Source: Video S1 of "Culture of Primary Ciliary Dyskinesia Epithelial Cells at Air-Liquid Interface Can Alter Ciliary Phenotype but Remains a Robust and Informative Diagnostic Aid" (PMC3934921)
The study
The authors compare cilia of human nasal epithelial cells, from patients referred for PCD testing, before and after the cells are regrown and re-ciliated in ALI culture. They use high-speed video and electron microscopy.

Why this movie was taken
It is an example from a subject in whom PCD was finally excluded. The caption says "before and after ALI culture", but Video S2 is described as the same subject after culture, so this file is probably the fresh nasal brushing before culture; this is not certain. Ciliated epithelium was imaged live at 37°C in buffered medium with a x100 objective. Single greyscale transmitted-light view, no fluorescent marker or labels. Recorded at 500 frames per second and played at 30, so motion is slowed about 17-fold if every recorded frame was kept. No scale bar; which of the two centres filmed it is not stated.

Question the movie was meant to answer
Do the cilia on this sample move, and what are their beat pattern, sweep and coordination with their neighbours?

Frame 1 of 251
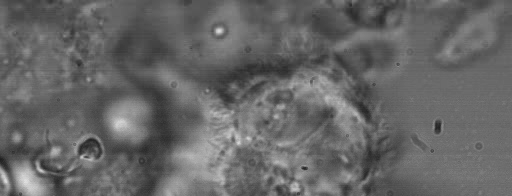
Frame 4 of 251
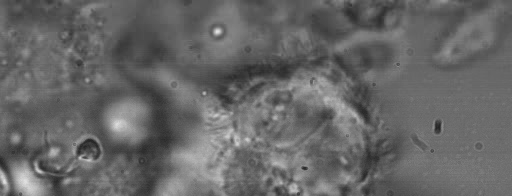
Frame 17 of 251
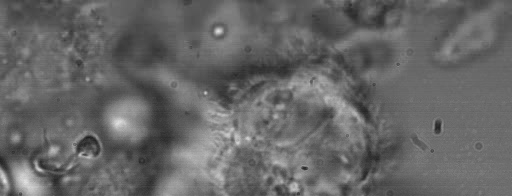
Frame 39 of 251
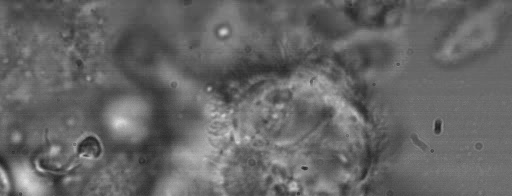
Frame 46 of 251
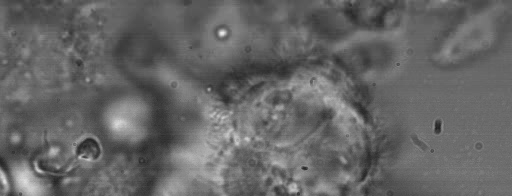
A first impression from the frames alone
The three faces may drive fluid in the same rotational sense around the cluster, although their rates differ. Notes and frames: the bundle on the open-medium flank flicks quickly toward the top face, the middle of the top face sweeps toward the blurred cells, and the flank facing the blurred cells leaves its comb away from the top face. Taken in order, these moves all circulate one way around the outline. Inference: if each is the effective stroke, the cells keep a shared polarity even though they do not share a rate or phase. That weakens the summary's suggestion that the faces' thrusts cancel, and makes a tethered or wedged cluster the likelier reason that it does not spin. Caveat: only the open-medium flick is clearly the fast phase. The flank's exit is only slightly faster than its entry, and the top-face return was not timed.

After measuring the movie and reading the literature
Cilia around a cell cluster disagree on direction
In one nasal cell cluster that a first viewer thought might push fluid one way round its edge, the cilia on the right do flick that way, but part of the left side flicks the opposite way in most beats, so a single shared direction is not supported; fluid flow itself could not be measured.

The proposal is that cilia on all three visible sides of this nasal cluster flick the same way round it (counterclockwise on screen), so that their thrusts add up. Two tests it needs cannot be run here: no drifting particle reveals net flow, and the paper's electron microscopy (Figure 2) shows no basal feet. What can be tested is which half of each beat is faster, and there one face fails.

On the open-medium flank the first reader is right. The bundle sinks slowly away from the top and snaps back toward it in 3 of 3 paired beats, about 8 frames against 15, a sawtooth visible in the raw kymograph.

On the top, one patch has a shorter leftward phase in 3 of 3 beats, but its peak speed agrees in only 2 of 3. The middle patch, on which the proposal leans, is faster to the right by peak speed in 5 of 5 beats, although two-dimensional flow and two of three ridge tracks lean left. I leave it undecided.

On the flank facing the blurred cells, the upper part leaves the top face faster than it approaches in 4 of 4 beats, as noted, although surrogate tests are not significant. Lower down, at y134-150, the reverse holds in 4 of 4 beats: about 6 frames toward the top against 17 away, with the fourth beat marginal. In the overlapping band just above it is 3 of 4. Flow measures, most ridge tracks in the band, and stabilised kymographs agree; the p values are not corrected for the many bands tested. Correct signs came back from synthetic sawtooths, though a mild asymmetry was not significant.

This meets the finding's own refutation test for part of that face. Whether the fast phase is the effective stroke, and why the groups differ, is inference. The cluster did not rotate measurably in half a second, which fits mixed thrust, tethering or contact with glass.

The claim covers one cluster in one movie; the other three show flat edges. The paper cites this video for poor coordination, and its figures and tables report frequency, equipment and ultrastructure, not direction. Cultured bronchial epithelium already shows circular domains and isolated groups with two beat directions, and nasal spheroids may rotate or not.

My reading: a fragment, probably pre-culture, whose patches differ in stroke direction or asymmetry, about 65% likely. Shared polarity masked by projection or crowding remains possible at about 17%.

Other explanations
1. True shared CCW polarity, with the left-middle reversal caused by projection, crowding by the blurred cells, or a recovery stroke seen as fast (about 17%). For: right flank and upper left are CCW. Against: left middle CW in 4 of 4 beats at y134-150, and top middle CW by peak speed in 5 of 5 beats. 
2. Left-middle cilia are entrained or pushed by the upper-left bundle rather than set by their own polarity (about 12%). For: both groups reach their upper turning point close together. Against: nothing decisive; not separable here. 
3. Analysis artefact from jitter, feature aliasing or compression (about 6%). For: low contrast; methods conflict on the top middle. Against: raw kymographs show the left slopes, and left y134-150 is CCW in only 0/75 stabilised and 1/75 unstabilised windows. 
Tethering or wedging as the reason for no spin is a separate claim and untested: no rotation in 0.5 s fits tethering, glass contact or mixed thrust.

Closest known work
Nearest: PMC5799192 (opened, passages read): cultured human bronchial epithelium has domains of circular beat order, some only a few cells wide, while an isolated group of neighbouring cells shows two main beat directions and not all cilia agree. Same: both the claimed circulation and the mixed directions found here. Differs: flat culture seen from above, not a brushed cluster in profile. PMC5364668 (opened, passages read): healthy nasal spheroids either rotate or beat without rotating; no patch-by-patch stroke direction. PMC11888266 (opened) and PMC10811512 (opened): engineered airway clusters rotate or circle depending on cilia distribution and shape; whole-cluster motion only. PMC7242329 (not opened; abstract): hydrodynamic alignment of beat direction. PMC3934921 (source, passages read): poor coordination in this video. What is left as new is only a patch-by-patch stroke timing in one brushed cluster.

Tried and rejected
Bead flow: no drifting tracer found; the two bright beads oscillate in place (mean position shift below 0.7 px on either axis), so net flow is untested, not excluded. Cluster rotation: none detected. Large flow boxes mixed opposite groups on the left (+0.69 at y112-130, -0.72 at y130-150), so narrow bands were used. Ridge tracking jumped between features in some top and left rows and was used only beside other methods. Top-middle direction left undecided: one-dimensional flow gives CW, two-dimensional flow and two of three ridges CCW. First registration call failed on an argument and was rerun.

